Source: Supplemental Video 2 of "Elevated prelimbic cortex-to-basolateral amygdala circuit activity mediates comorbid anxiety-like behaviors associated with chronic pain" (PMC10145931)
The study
The authors use a mouse model of neuropathic pain, spared nerve injury, and ask how prelimbic cortex (PrL) neurons with different projection targets relate to pain sensitivity and anxiety-like behaviour. They combine viral tracing, calcium imaging, optogenetics, slice recording and behaviour tests.

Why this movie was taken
It belongs to the sham-surgery control set for the calcium imaging. A retrograde AAV carrying the calcium indicator GCaMP6s was injected into the lateral/ventrolateral periaqueductal gray (l/vlPAG), so PrL neurons projecting there are labelled. They were imaged by in vivo two-photon microscopy through a right-angle microprism in a head-fixed, awake mouse. Greyscale; brighter means higher calcium. Three panels side by side show the same sham mouse at baseline before surgery (BL, left), 1 week (1W, middle) and 2 weeks (2W, right) after surgery. The printed clock runs from 00:00 to 04:59, apparently min:s, about 1 s per frame. No scale bar is visible.

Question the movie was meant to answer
What is the spontaneous calcium activity of these neurons in a sham mouse, and how does it compare between the three sessions?

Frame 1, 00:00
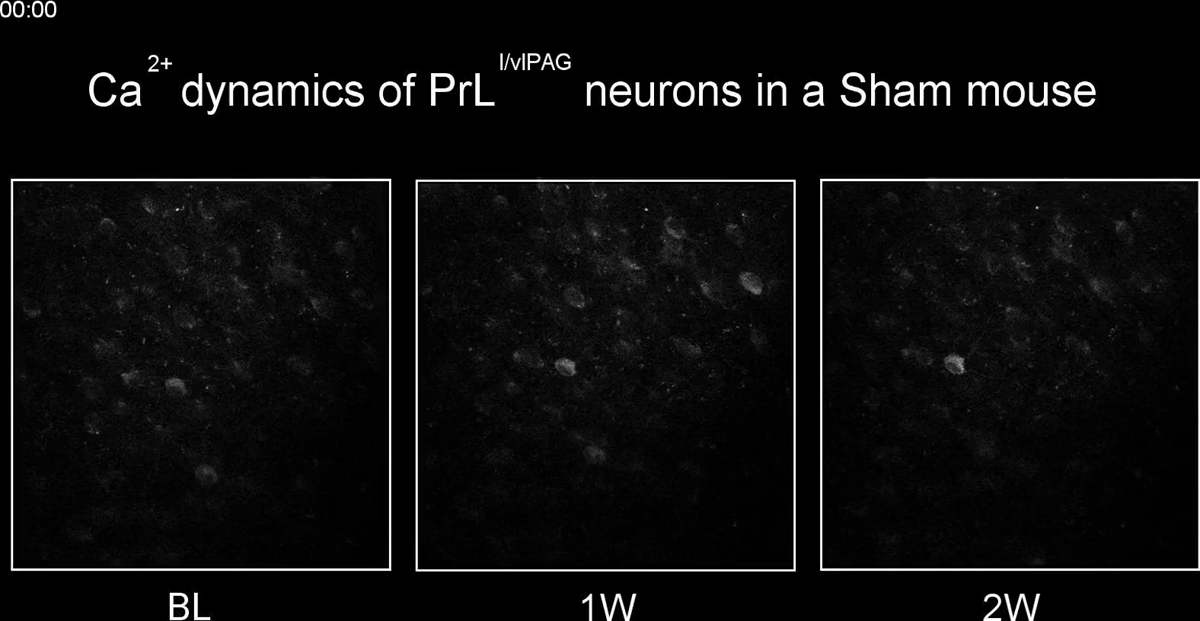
The labelled cells are prelimbic neurons whose axons reach the l/vlPAG, where the retrograde virus entered and gave them GCaMP6s. From other work, such corticofugal cells are mostly glutamatergic layer 5 pyramidal neurons, and the PAG they contact adjusts spinal pain transmission through the brainstem and helps organise defensive behaviour. When one fires, voltage-gated channels admit calcium, GCaMP6s binds it and brightens, then fades over a second or more as calcium is cleared, so the signal is a slow proxy for spiking, best at reporting bursts. Sham surgery leaves the nerve uninjured, so these sessions test how stable spontaneous activity is without neuropathy.

At this instant the population is mostly quiet: many somata are only faintly visible, several as rings with darker centres, as expected for an indicator largely excluded from the nucleus. A few neurons stand out, two clearly at 1W and one at 2W, and probably hold raised calcium after recent firing, although high indicator expression could also make them bright. The central neuron has a dimmer counterpart at BL in a similar arrangement of neighbours, so it is probably the same cell followed across weeks. The other bright 1W neuron has no equally bright match in the other sessions. One frame gives no firing rate, so session differences cannot yet be judged.

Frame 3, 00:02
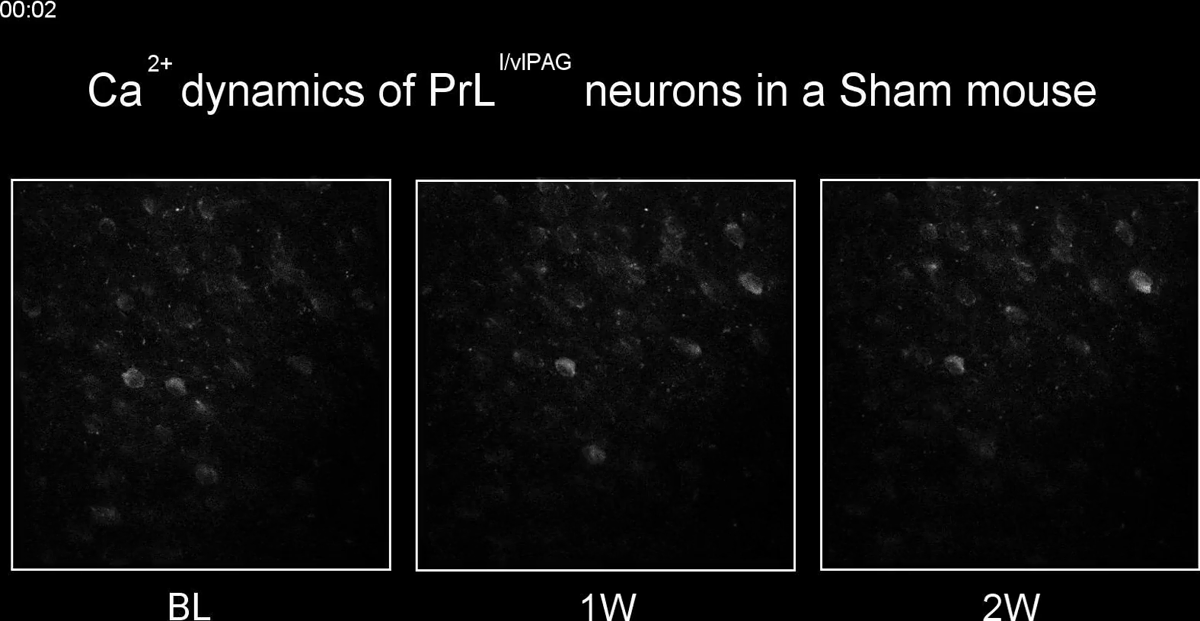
Individual PAG-projecting neurons fire in brief, separate episodes in all three sessions, so spontaneous activity is present both before and after sham surgery. At 2W a neuron that was almost invisible reaches strong GCaMP6s brightness within one clock second, as expected for calcium entry during a spike burst. Its position relative to the central cell matches the second bright 1W neuron, so they are probably the same cell; its missing match at 00:00 reflected quiet at that moment. At 1W that neuron fades at 00:01 and brightens again by 00:02, suggesting two bursts, although this drop is fast for GCaMP6s and slight focal movement could contribute.

At BL the central neuron's neighbour brightens, with weaker rises elsewhere. Several 2W somata also rise together, perhaps through shared input, while the central cell does not, which argues against a uniform gain change. The central neuron stays bright throughout, from sustained firing or high indicator expression. Two seconds are too few to rank the sessions.

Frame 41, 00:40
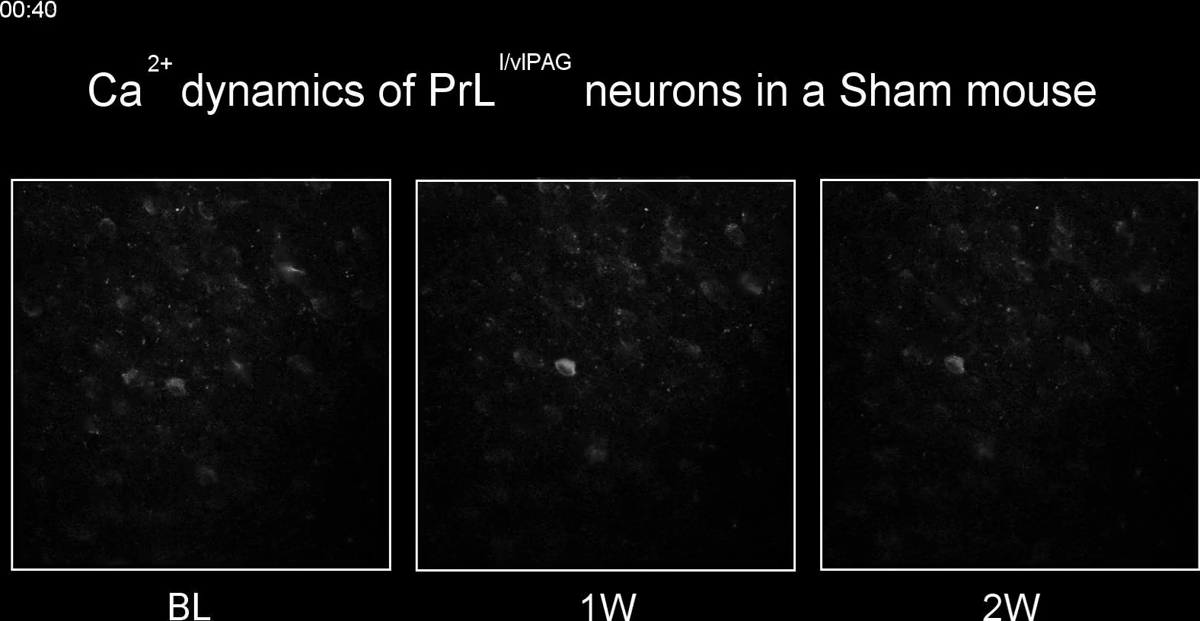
The PAG-projecting neurons keep firing in brief episodes that start and end independently. At 1W the second bright neuron and a neighbour above it form a peripheral pair: the upper one flares at 00:05 and the lower one brightens repeatedly, at 00:10, at 00:21-00:24 and near 00:39. The neuron below the central cell fires between them, at 00:11. At 2W the matching lower peripheral cell also fires at 00:20 and 00:39, but the recordings are separate, so matching clock times do not mean synchrony.

The strongest rise at BL comes at 00:15, when the central neuron brightens sharply and GCaMP6s also lights its proximal processes; it is back near its earlier level by 00:17. That suggests a spike burst, with action potentials probably invading the dendrites. Since this cell had room to rise, its steady glow at BL probably owes more to resting indicator than to continuous bursting. A different BL soma then fires strongly at 00:20 and again at 00:36. At 1W the central cell builds up gradually from 00:33 to 00:36, as if successive spikes added calcium. At 00:40 a short, tapered structure lights up at BL, probably a process or the edge of an active soma. Video compression holds much of the faint image still from about 00:18 to 00:35, so weak events there could be missed and the sessions still cannot be ranked.

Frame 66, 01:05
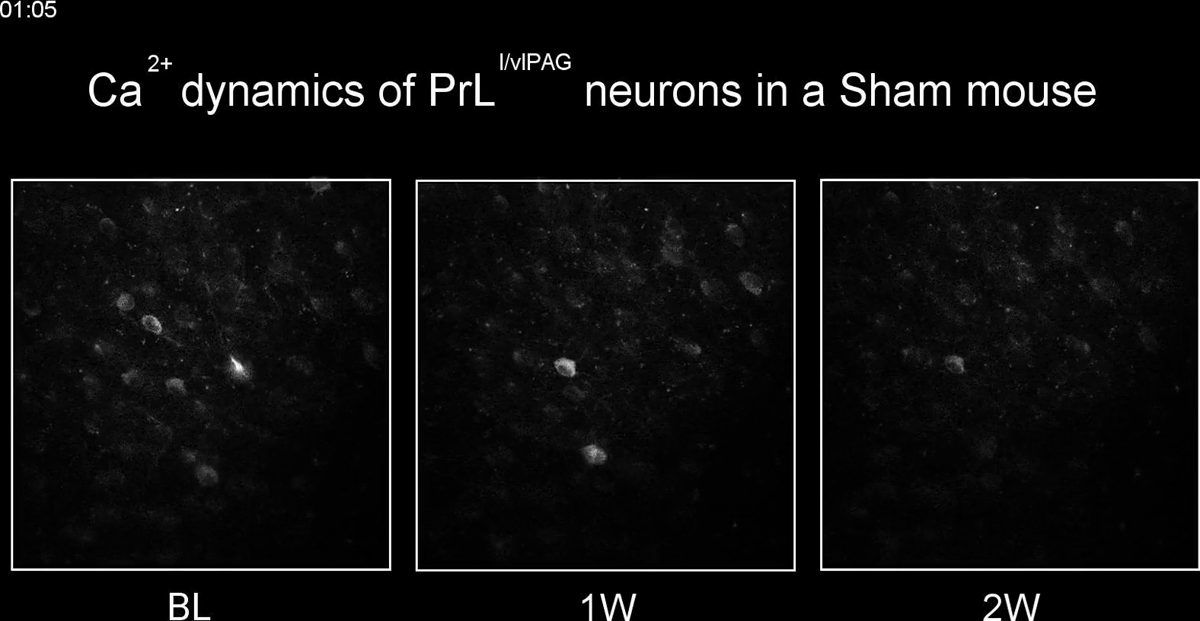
At BL, a small group of PAG-projecting neurons becomes active together after a quieter spell. By 01:05 a tapered neuron beside the central cell, near background at 01:01, reaches the strongest GCaMP6s signal in that session, probably from a spike burst. A thin process runs from it, possibly the apical dendrite of a pyramidal cell. Two neighbouring somata also brighten, with dark nuclei, while the central cell does not. This selectivity favours shared input to a subset over a field-wide focus change, though one coincidence could be chance.

At 1W, co-activation comes earlier: at 00:42-00:43 both cells of the peripheral pair brighten together with the central cell and a ring-shaped soma above it. The central cell then reaches a much higher peak at 00:54, with several processes lit, declines over about four seconds and rises again near 01:01. Its activity therefore adds to its resting glow, and the larger burst probably reached its dendrites. The neuron below it fires at 00:56, is dim by 01:00 and bright again at 01:05, two separate episodes. At 2W, the central cell peaks alone at 00:42, has fallen back by 00:46, and few other clear events follow. This lull does not establish lower activity at 2W.

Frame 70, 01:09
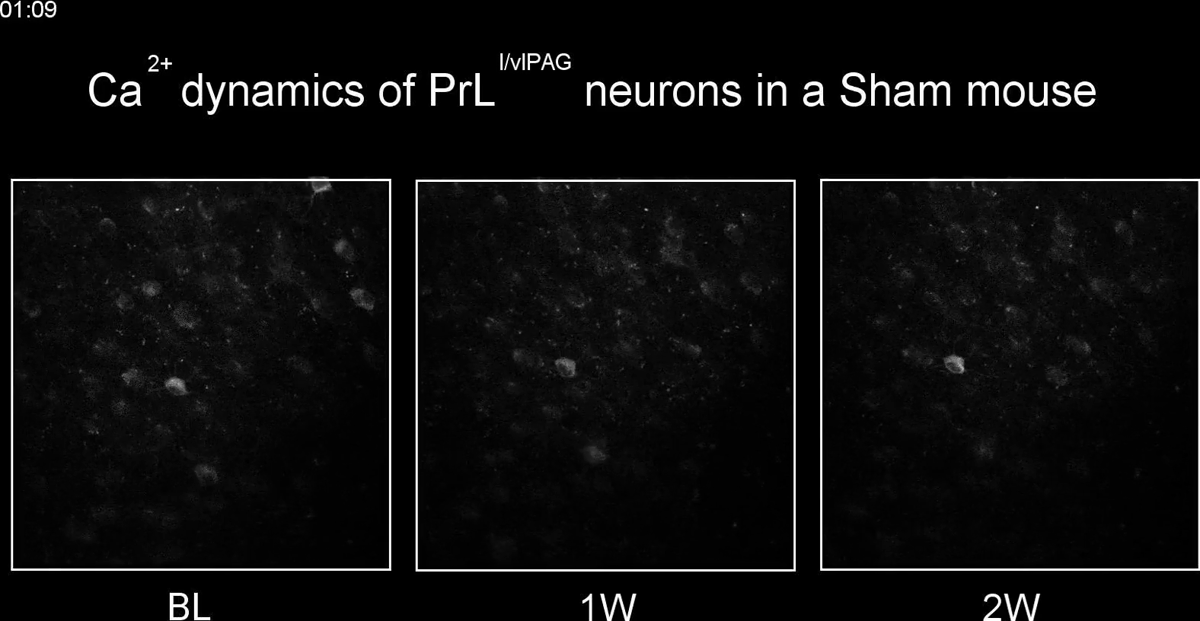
At BL, activity moves among different PAG-projecting neurons rather than holding one group active. The tapered neuron and its two co-active neighbours drop sharply by 01:06, just as another soma flares briefly. The central cell's neighbour then brightens at 01:07-01:08, joined at 01:08 by a ring-shaped soma farther above. Both fade by 01:09, when the central cell is brighter and a few peripheral neurons rise. Synaptic relay takes milliseconds, so this second-scale turnover need not be a chain from cell to cell; changing cortical or thalamic input to overlapping subsets is a likely cause. Several drops within one clock second are fast for GCaMP6s after a strong burst, so small focal shifts or compressed playback may contribute, though nearby somata stay visible.

At 1W, the neuron below the central cell declines without a new burst, while an upper neuron fades and briefly rebrightens at 01:08. At 2W, the central cell recovers by 01:09, so its earlier dimming was a temporary lull.

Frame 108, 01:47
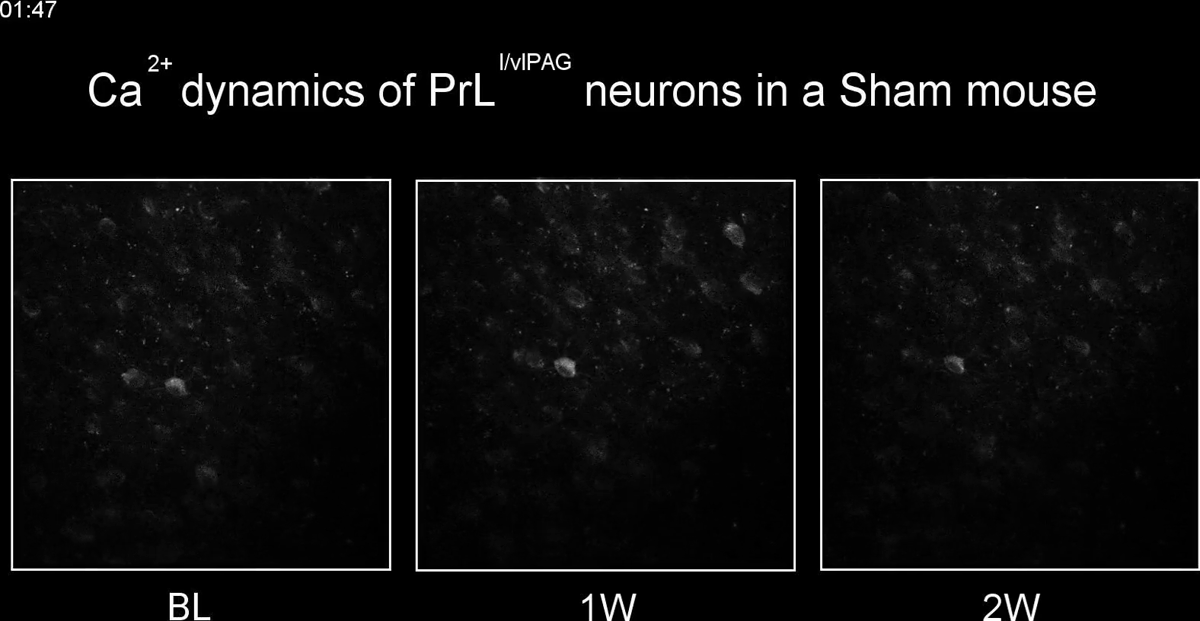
At 1W, overlapping subsets of PAG-projecting neurons become active together twice within about seven seconds. At 01:30-01:31 the peripheral pair brightens, the lower cell most strongly, along with smaller upper cells, while the central cell stays near its usual level. At 01:36-01:37 the central cell gives the largest signal of this interval, now with the neuron below it, the ring-shaped soma and a weaker peripheral pair. The ring-shaped soma is also bright at 01:34, between the two events, so membership changes from one to the next. Recurrence favours shared input, though two episodes are weak evidence. All are dim by 01:41, and only a modest rise of the upper peripheral cell follows at 01:47.

At BL, cells fire mostly one or two at a time: a soma at the tissue's edge at 01:14, the central cell near 01:21, the upper peripheral soma at 01:23, then the lower one at 01:37 and, with a small upper cell and the neuron below the central cell, at 01:40. At 2W, those same three positions brighten together for about a second at 01:24, probably the same neurons; otherwise only single cells fire, at 01:39 and 01:40. The sessions' busy moments fall at different times, so a ranking needs event counts over the full recording.

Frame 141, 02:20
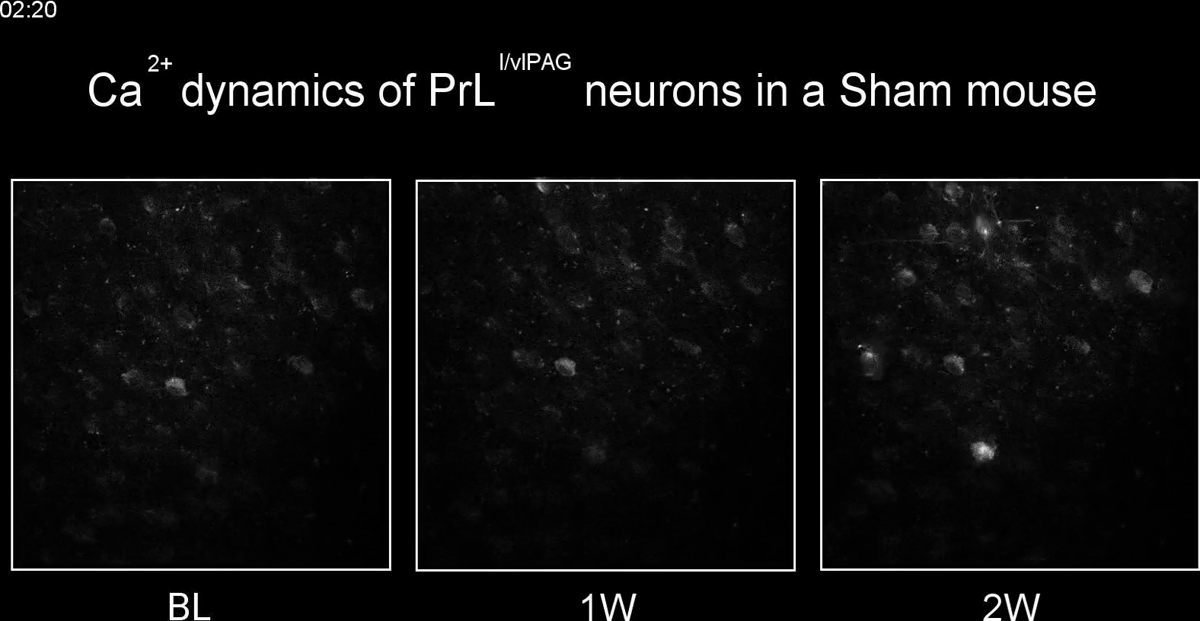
At 2W, a large subset of PAG-projecting neurons becomes active together after about twenty seconds of little but single-cell events, the broadest co-activation so far. It begins abruptly at 02:17, when the neuron below the central cell goes from faint to strongly bright within a second, with the lower peripheral soma and a smaller upper cell. More upper somata join at 02:18-02:19. At 02:20 the deeper neuron is brighter still, a soma at the opposite edge appears, and one upper soma lights up with thin processes radiating from it, probably dendrites invaded by action potentials during a burst. The central cell, which had peaked near 01:52, barely changes and fine background puncta persist, so a gain or focus change is unlikely. Recruitment over three seconds suggests rising shared input that cells reach at different times, perhaps with a movement or arousal shift, though behaviour is not shown.

At 1W, activity returns to single cells. The upper peripheral soma peaks at 01:49 and, with its processes lit, again at 02:05; a deep soma flares faintly near 01:59, another upper one at 02:04, and the central cell at 02:10. At BL, the central cell and both peripheral somata rise together at 01:50, then firing stays sparse. The burst supports reading the earlier 2W quiet as a lull rather than a lasting reduction.

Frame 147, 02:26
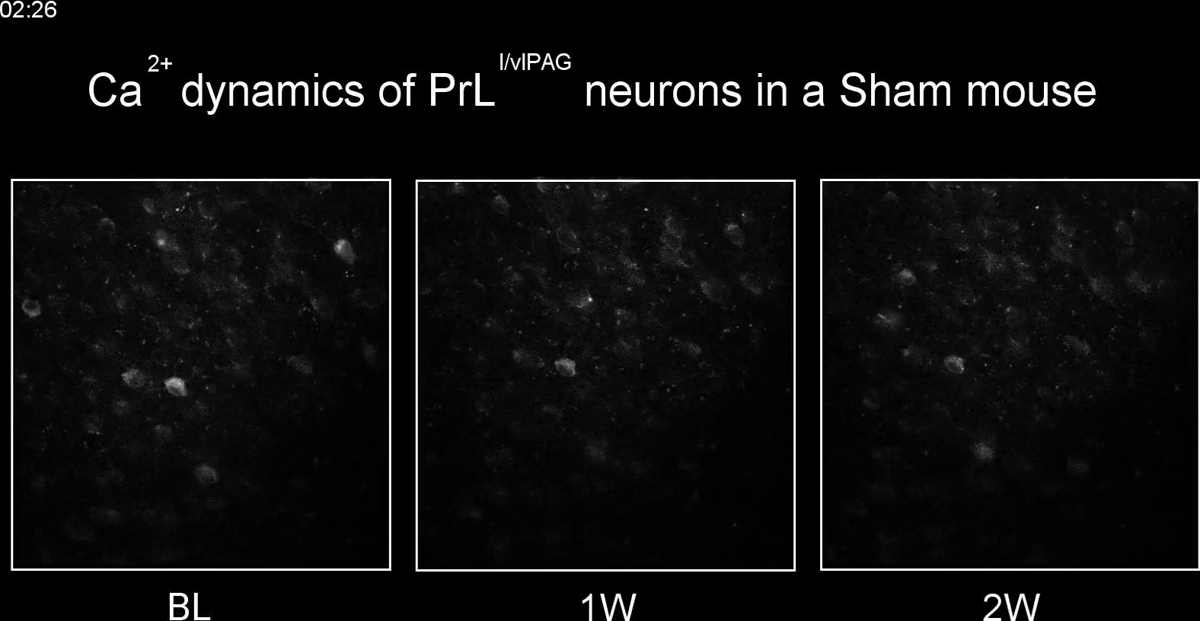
At 2W, the broad co-activation of PAG-projecting neurons ends quickly and its members separate. The soma with radiating processes and several neighbours are near background by 02:21, while the neuron below the central cell dims, rebrightens at 02:22 and declines through 02:26, probably because it fired again before calcium was cleared. The one-second losses are fast for GCaMP6s after a burst, so compressed playback or a brief focal shift may have sharpened the 02:20 event. A different upper soma rises at 02:22, and a smaller group flares at 02:25 and is mostly gone a second later.

At BL, single peripheral cells flare at 02:21 and 02:22. After two quiet seconds the central cell, its neighbour, a deeper soma and several outlying neurons brighten by 02:26, suggesting newly recruited shared input. At 1W, a neuron beside the central cell rises briefly at 02:21, and the central cell brightens modestly around 02:23-02:25. Broad recruitment is therefore brief and not confined to the post-sham sessions.

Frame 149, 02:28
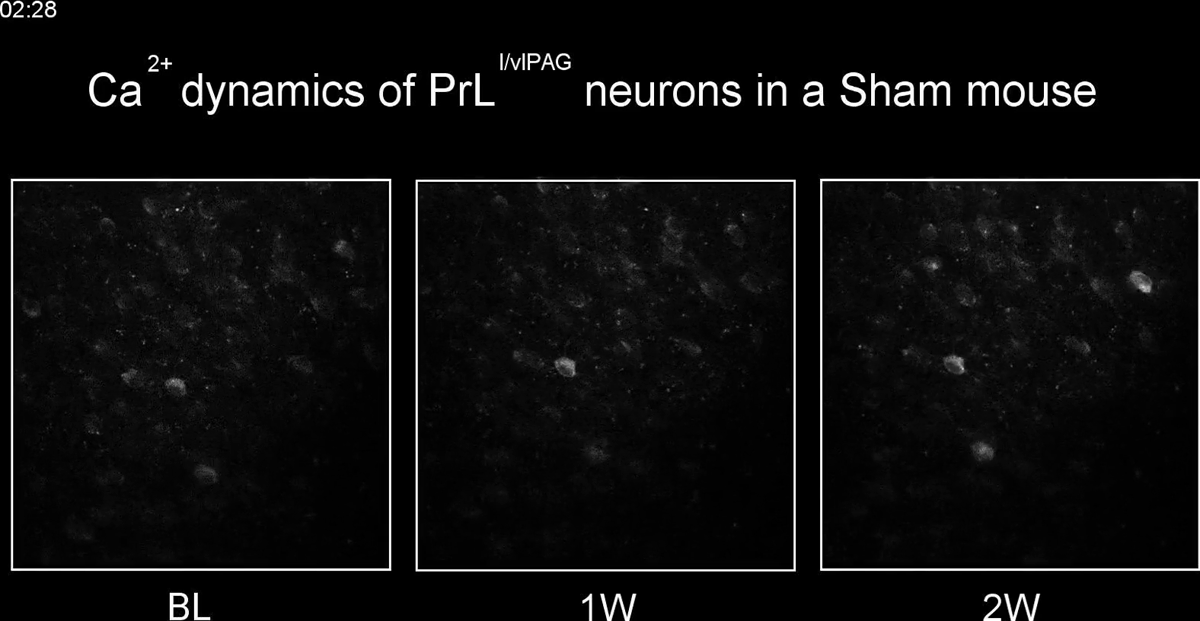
At 2W, another mixed subset of PAG-projecting neurons becomes active, showing how quickly participation changes. A peripheral soma that was barely visible through 02:27 reaches the strongest GCaMP6s signal in view by 02:28, with a darker centre consistent with nuclear exclusion, so it probably fired a burst. The neuron below the central cell rebrightens after its decline, the central cell rises modestly, and a few upper somata appear. The two upper somata active at 02:26 have faded, so this is not a uniform gain change; shared input to a different subset is likely.

At BL, the earlier group disperses unevenly: the peripheral cell fades first, the neuron below the central cell peaks at 02:27, and both it and the central cell are dimmer by 02:28. That deeper neuron holds the same position relative to the central cell in all three sessions, so it is probably one cell intermittently active before and after sham surgery. At 1W, the central cell brightens slightly; a flare at the tissue edge lasts only one frame.

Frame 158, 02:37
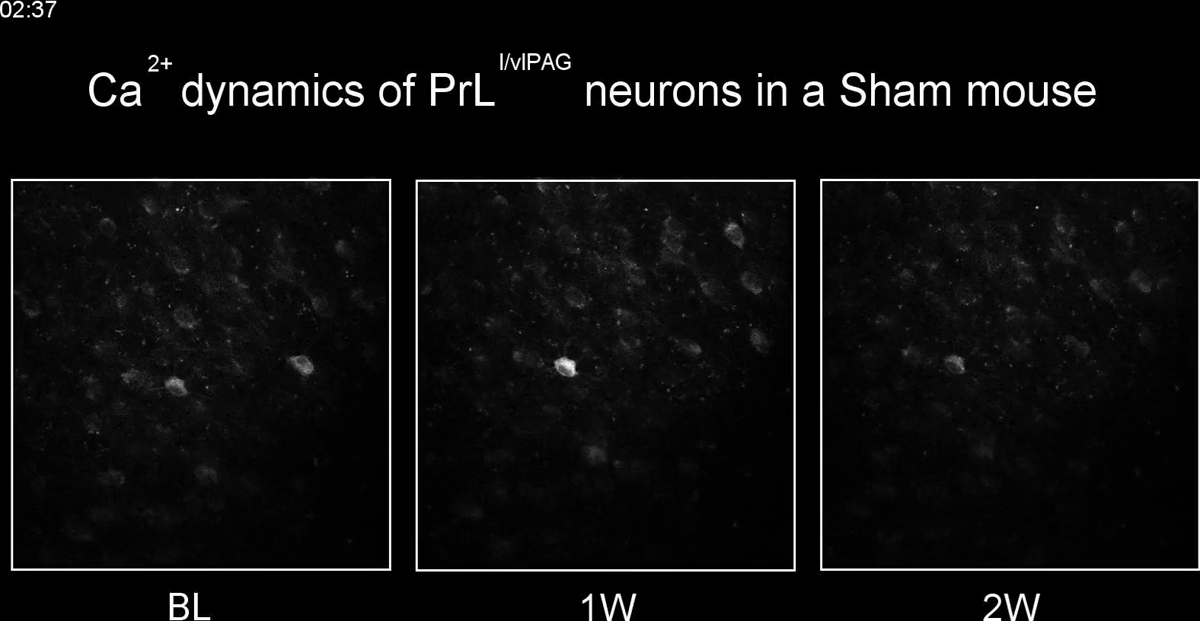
At 1W, the central PAG-projecting neuron builds up calcium after 02:34 and by 02:37 reaches its strongest GCaMP6s signal of this interval, probably because successive spikes add calcium faster than the cell clears it. An upper peripheral soma keeps a different rhythm: it brightens from 02:32 to a peak near 02:34, dims by 02:36 and partly recovers at 02:37, as a lower peripheral cell appears. The two strongest cells therefore overlap only partly, suggesting separate drives with some shared input.

At BL, the central cell's neighbour flares at 02:31 and fades by 02:34. A peripheral neuron, faint at 02:36, then lights up strongly at 02:37, with a ring-shaped soma above the central cell. Dimmer somata hold that peripheral neuron's relative position at 1W and 2W, so it is probably retained but less active there at this moment.

At 2W, the mixed subset is largely gone by 02:30; its peripheral cell rises again only weakly at 02:34, leaving another lull.

